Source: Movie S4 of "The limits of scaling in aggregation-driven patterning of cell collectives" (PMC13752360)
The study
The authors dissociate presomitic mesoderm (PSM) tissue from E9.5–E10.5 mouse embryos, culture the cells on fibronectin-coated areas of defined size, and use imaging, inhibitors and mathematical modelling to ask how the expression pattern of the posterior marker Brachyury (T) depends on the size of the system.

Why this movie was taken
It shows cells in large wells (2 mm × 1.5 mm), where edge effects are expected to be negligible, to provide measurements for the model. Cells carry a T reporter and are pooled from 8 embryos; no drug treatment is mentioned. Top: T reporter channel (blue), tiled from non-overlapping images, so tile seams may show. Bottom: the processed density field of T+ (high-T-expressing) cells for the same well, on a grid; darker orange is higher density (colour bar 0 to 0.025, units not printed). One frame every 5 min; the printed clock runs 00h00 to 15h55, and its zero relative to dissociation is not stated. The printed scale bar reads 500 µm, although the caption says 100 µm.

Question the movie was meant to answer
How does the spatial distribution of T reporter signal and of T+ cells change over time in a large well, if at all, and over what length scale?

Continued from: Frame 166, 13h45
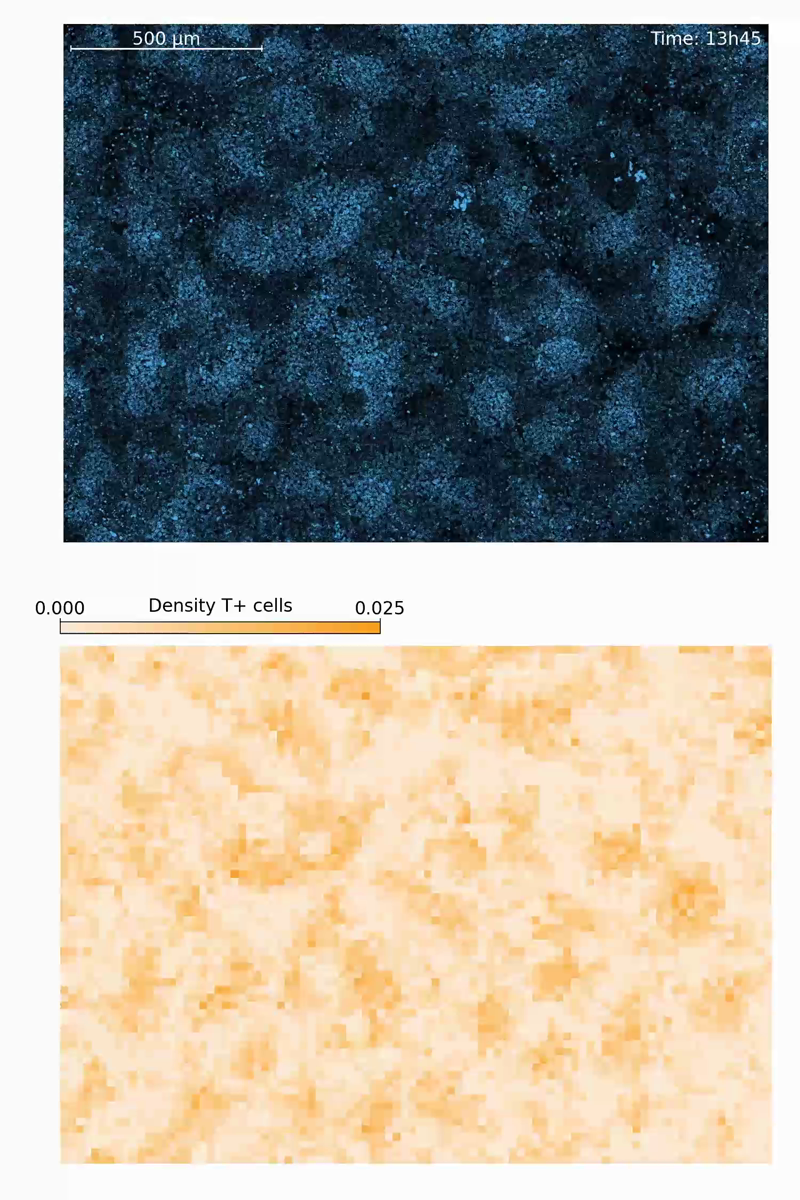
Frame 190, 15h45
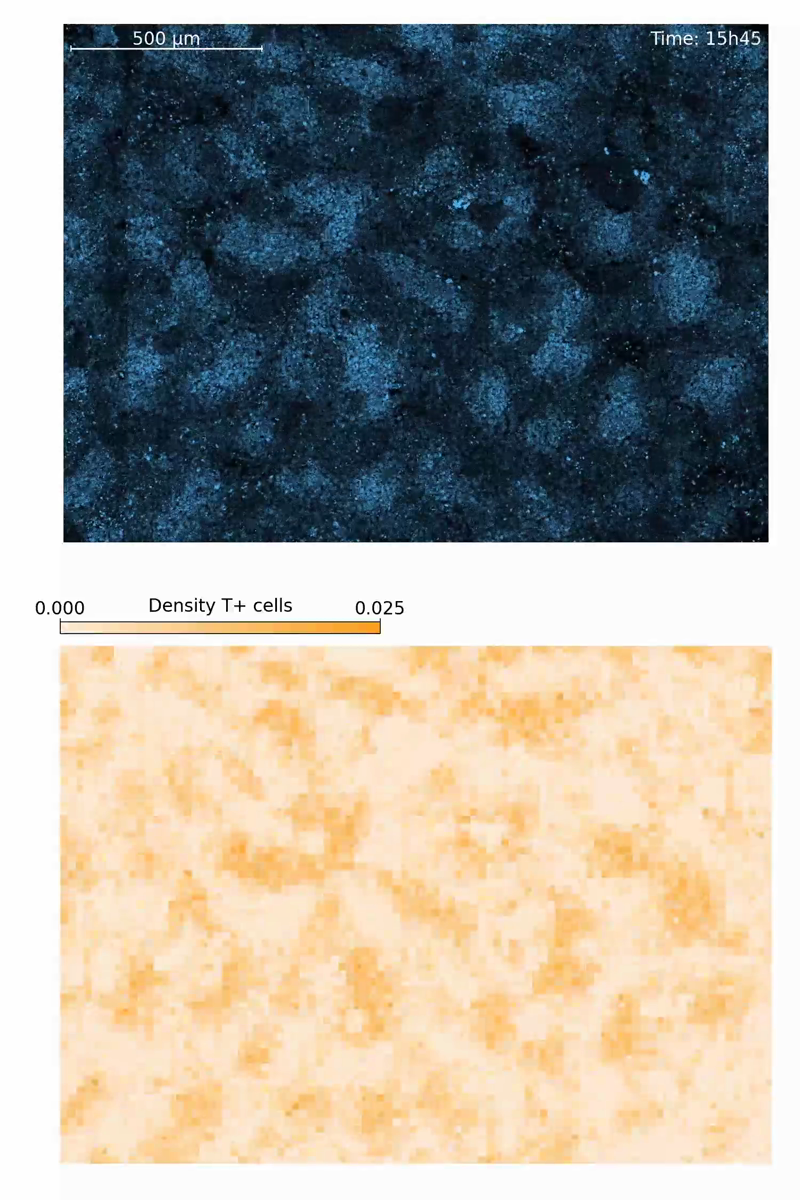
T+ cells are refining an established pattern rather than laying down a new one. Most territories, including the long-lived cluster, keep their positions, gain cleaner edges and brighten a little further, and the density field now follows several outlines better. A faint oblique patch resolves gradually into a T+ band roughly 280 µm long and 100 µm wide. Two neighbouring patches below and to one side of the long-lived cluster become fully linked as the dimmer lane between them fills, so the spacing is still uneven. Local T maintenance with T loss in the lanes, or short-range sorting, still fits.

The elongated territory develops a deeper T-low notch between its lobes, but they stay joined, so division is unproven.

The layer is also still remodelling. The T-low oval has widened since mid-movie and now measures roughly 130 by 190 µm, and another smooth-edged dark area near the bright clump becomes clearer, partly rimmed by T+ cells. A small gap beside a T+ patch in the lower half closes, whereas a sharp dark hole at the edge of the central patch stays open. The dark lane beneath the long-lived cluster partly refills. That lane was therefore probably a temporary opening rather than a stable T-low border.

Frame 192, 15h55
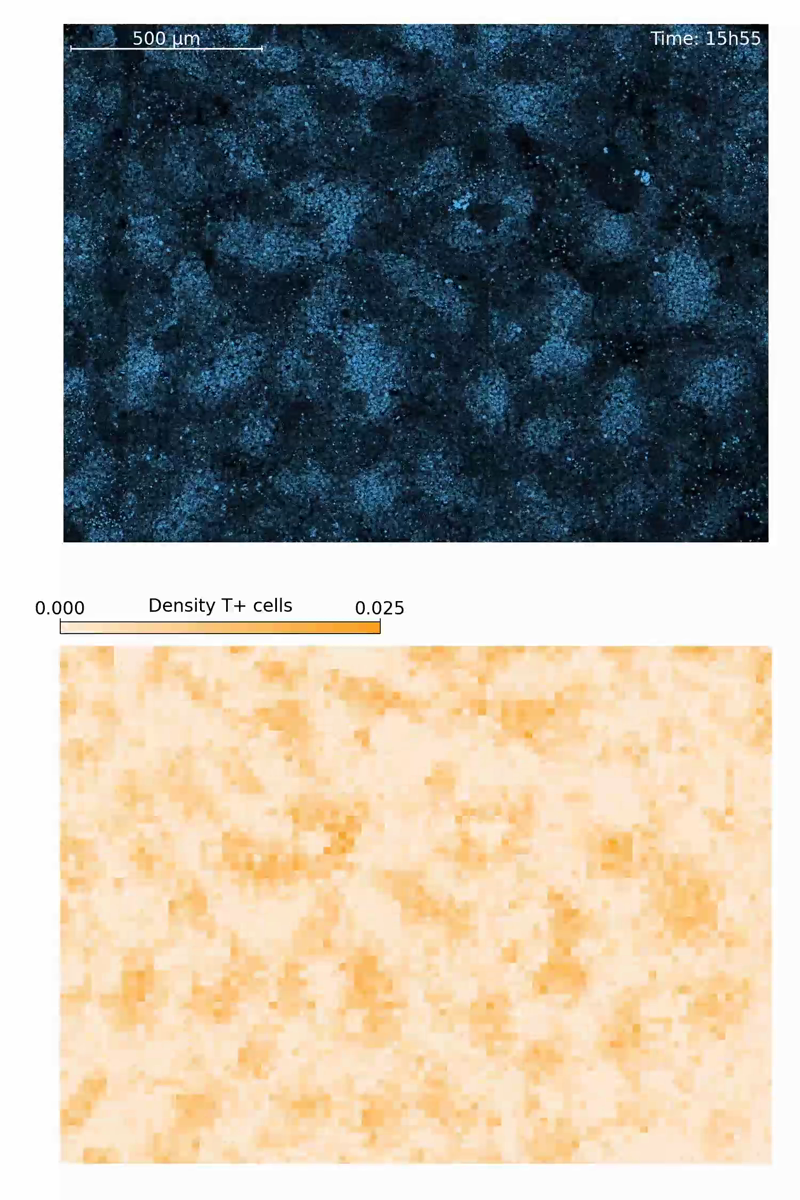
The T+ cells do not visibly reorganise in these last ten minutes. The long-lived cluster, the oblique band, the still-joined lobes of the elongated territory and the T-low oval all keep their places, as expected for a pattern that changes over hours. The density field is redrawn over a few grid squares and a pale spot beside the central patch fades, but this is probably encoding: the matching T-low pocket has been in the reporter for hours and is still there. The pale core of the elongated territory is likewise dim in the reporter itself, so it is real local T depletion and not only undercounting in a crowded area.

Overall, a mixed population has separated without any imposed axis into T-high territories mostly 100–200 µm across, whose nearest neighbours lie about 160–270 µm away, typically near 200 µm. In earlier work, dissociated and re-aggregated mouse PSM formed foci with T at their centres, 242 ± 70 µm apart (PMC4752819), a similar scale. Uneven shapes here suggest an approximate intrinsic length rather than a regular lattice. Position is partly inherited from plating: the 00h00 map already correlates with the final one at about 0.4–0.5. Sorting and signal-dependent T maintenance remain unresolved without cell tracks.

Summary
Presomitic mesoderm cells from eight embryos, pooled without their original axis, separated into T-high and T-low territories over about 16 hours. At 00h00, T+ cells were mixed across the well, with only small clusters. For the first four to five hours cells probably spread into a layer, overall T+ density rose by about half, and clusters held their places without gaining relative contrast. Between 05h45 and 07h45 they became broader patches. From 09h45 to 11h45, territories sharpened first around the long-lived cluster, then across much of the well. By 13h45 most positions were stable, but contrast was still rising at the end, as lanes darkened and territories such as the long-lived cluster brightened. Because patches sharpened largely in place, long-range migration is unlikely to have built them. Short-range adhesive sorting, or local signalling that sustains T in patches while it falls between them, would each fit. In earlier re-aggregation experiments PSM cells did sort by origin, but foci formed at similar spacing without those differences (PMC4752819). In the embryo, Wnt and FGF sustain T, but neither is reported here. The cell layer was also remodelling: some gaps filled, while smooth-edged T-low areas became outlined and persisted.

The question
The distribution changes from fine, weakly clustered speckle to separate T-high territories, mostly 100–200 µm across, with nearest neighbours about 160–270 µm apart using the printed bar. At the sites of the final pattern, territory-to-lane reporter ratio goes from about 1.3 in the first hours to 1.5 at 07h45, 1.9 at 11h45 and 2.5 at the end. The spatial autocorrelation of the reporter falls to half at about 30 µm at 00h00 and 50 µm from 09h45 on, with a trough near 160 µm and only a trace of a second peak near 320 µm. So the movie answers clearly that a pattern forms with an approximate scale, not a lattice. Comparing 00h00 with 13h45 and 15h55 shows the change best; 03h45 and 07h45 show the gradual transition. The T+ density field agrees but is coarser, with blurred borders and encoding flicker. Tile shading adds some false large-scale variation. Replicate wells are needed for a firm value. One well size cannot show dependence on system size, nor can this movie identify the mechanism.

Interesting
First, the final territories were partly foreshadowed at plating. The smoothed 00h00 map already correlates with the final one at about 0.4–0.5 in reporter and density, even without the long-lived cluster. Initial crowding or undissociated clumps may seed domains. The correlation is clear; the cause is a guess. Stricter dissociation, or deliberately placed T+ clumps with a total-cell marker, would test it.

Second, smooth-edged T-low areas became outlined, including an oval already dim at the start, distinct by 05h45 and about 130 by 190 µm at the end, and another beside a bright clump, partly rimmed by T+ cells at 15h55. The oval's signal stays above that of the darkest gaps, so a T-low aggregate is more likely than a tension-driven hole, but neither is proven. A nuclear or membrane marker with z-stacks would distinguish these.

Third, the elongated territory's two lobes, separated by a dimmer saddle from early on, grew a deeper notch but stayed joined, while two patches near the long-lived cluster linked gradually, mainly between 11h and 14h30. The study's longer-time movie also marks merging events. Whether domains adjust towards a preferred size by splitting or fusing is uncertain from two cases. Longer imaging with single-cell tracking would test it.

